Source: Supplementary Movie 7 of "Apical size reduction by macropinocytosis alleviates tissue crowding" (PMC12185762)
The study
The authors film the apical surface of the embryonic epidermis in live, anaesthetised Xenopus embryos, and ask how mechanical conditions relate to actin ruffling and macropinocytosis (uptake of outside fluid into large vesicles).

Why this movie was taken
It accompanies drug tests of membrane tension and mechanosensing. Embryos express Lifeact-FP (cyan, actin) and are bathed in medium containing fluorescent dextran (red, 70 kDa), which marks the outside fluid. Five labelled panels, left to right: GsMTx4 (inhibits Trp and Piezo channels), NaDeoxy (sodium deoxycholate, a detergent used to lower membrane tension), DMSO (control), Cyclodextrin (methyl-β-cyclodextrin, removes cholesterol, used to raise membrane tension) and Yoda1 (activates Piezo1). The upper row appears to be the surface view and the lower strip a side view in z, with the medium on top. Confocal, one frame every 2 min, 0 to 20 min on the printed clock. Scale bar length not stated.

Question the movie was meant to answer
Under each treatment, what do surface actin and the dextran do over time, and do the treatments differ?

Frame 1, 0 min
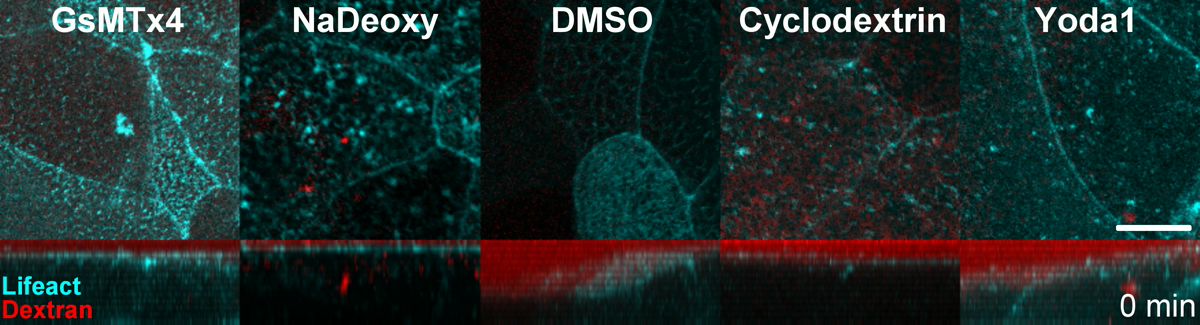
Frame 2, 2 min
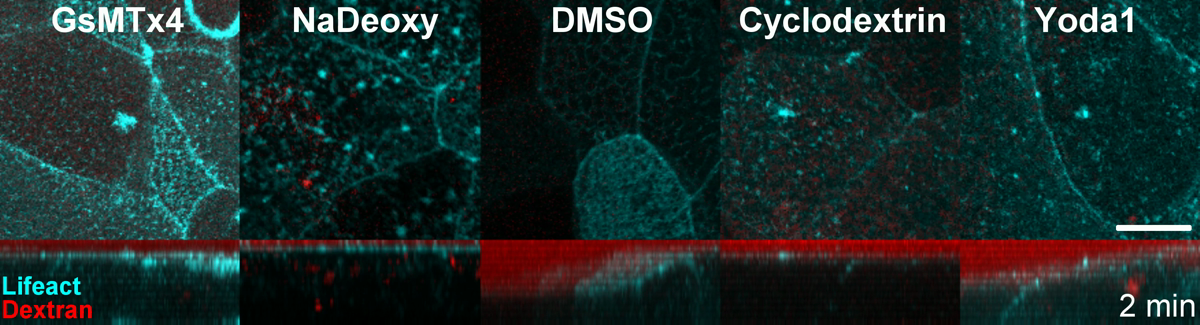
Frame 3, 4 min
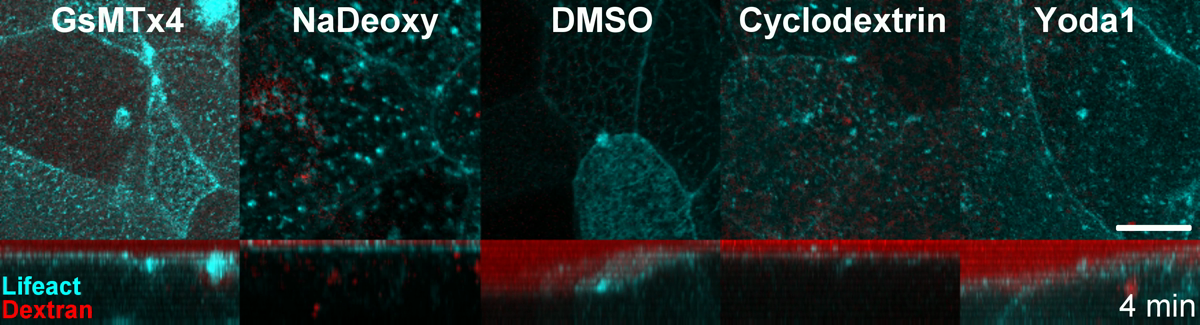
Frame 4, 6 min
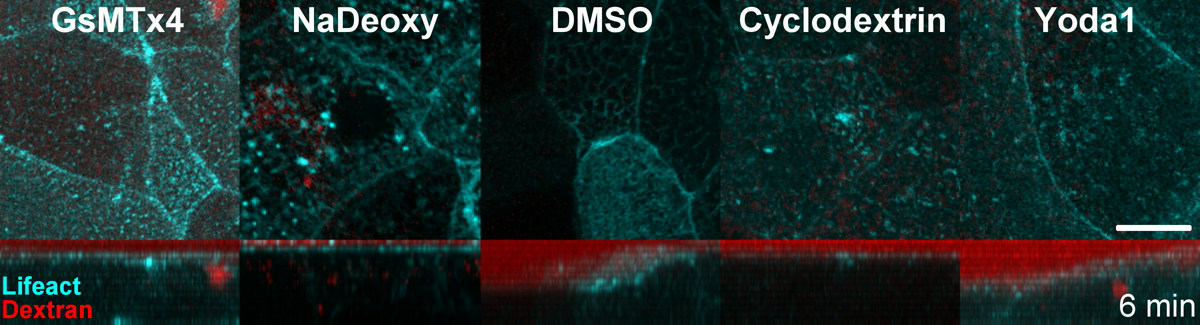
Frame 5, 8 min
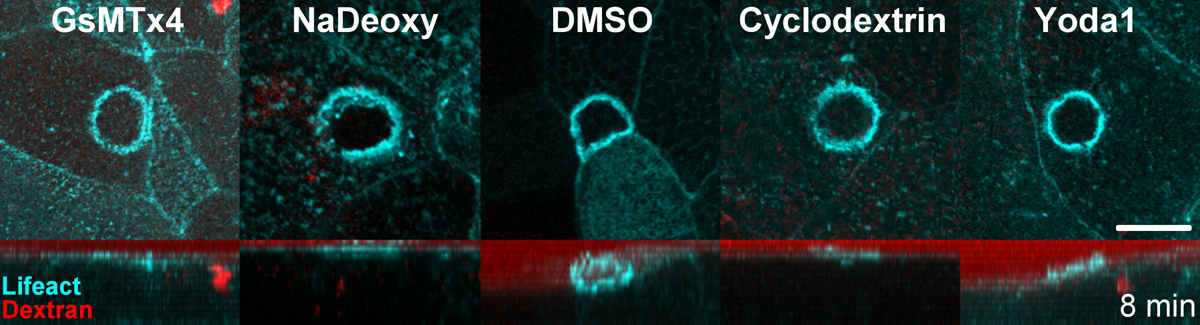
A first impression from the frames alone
A tricellular vertex appears to be drawn toward the ruffle and to relax only partly afterwards. At 0-2 min the vertex lies well to one side of the later ruffle site. By 14-16 min it lies much closer, displaced by roughly three quarters of the scale bar. The cell edge leading away from the ruffle looks longer, and the edge joining the vertex to the neighbouring bright junction spot looks shorter. By 20 min the vertex has moved back slightly. The bright junction spot hardly moves throughout, which argues against simple panel drift. The junctions at this vertex are also sharper and brighter after the ruffle than before it. Inference: the collapsing ruffle pulls on the junctional network, so a macropinocytic event is a mechanical event for neighbouring cells, and junctional actin strengthens in response. The earlier notes recorded only that the ring formed near a vertex.

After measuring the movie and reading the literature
Cell corner dragged inward as fluid-uptake ring closes
As a ring of actin closes to swallow outside fluid, a nearby meeting point of three skin cells moves inward and the adjoining cell edge shortens by about a quarter, one example of the cell-surface shrinkage the paper already measures.

Two parts of the reader's claim fail. Junctional actin is not shown to strengthen: a far edge sharpens as much as the near ones, mostly before the ring, while dextran in the surface view falls from 33 to 6, so depth or display changes. Nor does the corner relax in this panel: the reference spot moves back too and the edge stays short. Lengthening of the right-hand edge cannot be tested inside the crop.

The inward movement is real in this one event. The edge from the corner to the bright junction spot holds at about 86 px for four frames, shortens to 80 px as the ring appears, 70 px at 10 min and 62-64 px from 14 to 20 min: a 27% loss. The opposite edge stays at 103-110 px, so drift or zoom cannot explain it, and the lower junction moves inward as well. The corner is continuous to 10 min, hidden at 12, and has the same three edges later. The shift is about 0.4 scale bar, not 0.75; actin filling the corner at 14-16 min probably inflated the estimate.

Of five panels in this movie, three show clear inward movement: cyclodextrin, GsMTx4 and the DMSO control, where two host corners approach from 105-110 to 90 px and end at 95. NaDeoxy is mixed: the cell narrows, but two corners move away from the ruffle before drift correction. Yoda1 drifts too much to read. In two of two other movies measured the host cell shrinks: about 15% in Movie 4, where a neighbouring small cell does not, and 14-17% in Movie 2 by hand outline.

The best explanation is that the host's apical surface shrinks and carries its attached junctions inward. Whether the ring pulls or the junctions yield as membrane is withdrawn is untested; positions alone cannot tell. Nothing here compares the drugs.

This is the source paper's central result: about 10% area loss, about 10% shortening of associated junctions with single values to about -30%, higher inferred tension in the nearest junctions, and stretched neighbours. The figure for the drug experiment, Fig. 2h, plots only event counts, so this vertex is not singled out, but the reader's inference that uptake is a mechanical event for neighbours is already published.

One weak lead remains. Length recovers by about two thirds in one Movie 4 cell, where area does not recover, and by about a third in the DMSO control, but not in the cyclodextrin event. Three events cannot establish a rule.

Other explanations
1. Panel drift as main cause: about 3%; TL-B stays constant, and B moves at most about 6 px in x and 12 px in y while V moves up to 33 px in x. 2. Early and late vertices are different junctions: about 3%; continuous to 10 min, same three edges after, with a one-frame gap at 12 min. 3. Focal change shifting slanted junctions as main cause: about 5%; depth is not constant (dextran 33 to 6), but most of that fall precedes ring closure whereas the length is flat until 6 min. 4. Ruffle actin in the corner exaggerating the shift at 14-16 min: about 70% as the source of the reader's 0.75-bar figure. 5. For the brightening: focus or display about 60%, residual ruffle actin at the corner about 25%, tension-driven recruitment about 15%. Movie 4 is mixed: Lifeact ratio of the ruffle-bearing junction 2.0-2.5 before, 2.5-2.8 at 17.5-30 min (for recruitment), but its raw peak does not rise (55-81 to 50-62) and the adjacent edge falls 2.7-3.1 to 1.9-2.6 (against).

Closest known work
PMC12185762 (opened; source paper, nearest): same phenomenon over 40-43 cells, with tension inference. Left over: a single vertex track under cyclodextrin, which is an illustration, not a new finding. PMC10916863 (passages read): Hydra macropinocytosis inhibited by stretch, possible role in tissue remodelling; the passages read do not report displaced neighbour junctions. PMC12448316 (passages read): apical constriction with tricellular-junction remodelling in Xenopus ectoderm, no macropinocytosis in the passages read. Abstracts only: PMC9148979 (constricting tissue pulls neighbours in fly dorsal closure) and PMC6291457 (junction length falls with apical area).

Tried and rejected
Automatic dark-cell step fit: noisy at 0-4 min, confused by the ring at 8-10 min; support only. Movie 2 watershed leaked in several frames, replaced by hand polygon. Movie 4 myosin ratios: background rises throughout, rejected. Side-view height: peak pinned at row 255, uninformative. Junction-strengthening claim: failed its far-edge control. NaDeoxy boundary detection: noisy, and its vertex motion runs against the claim; Yoda1: drift too large, no number taken.

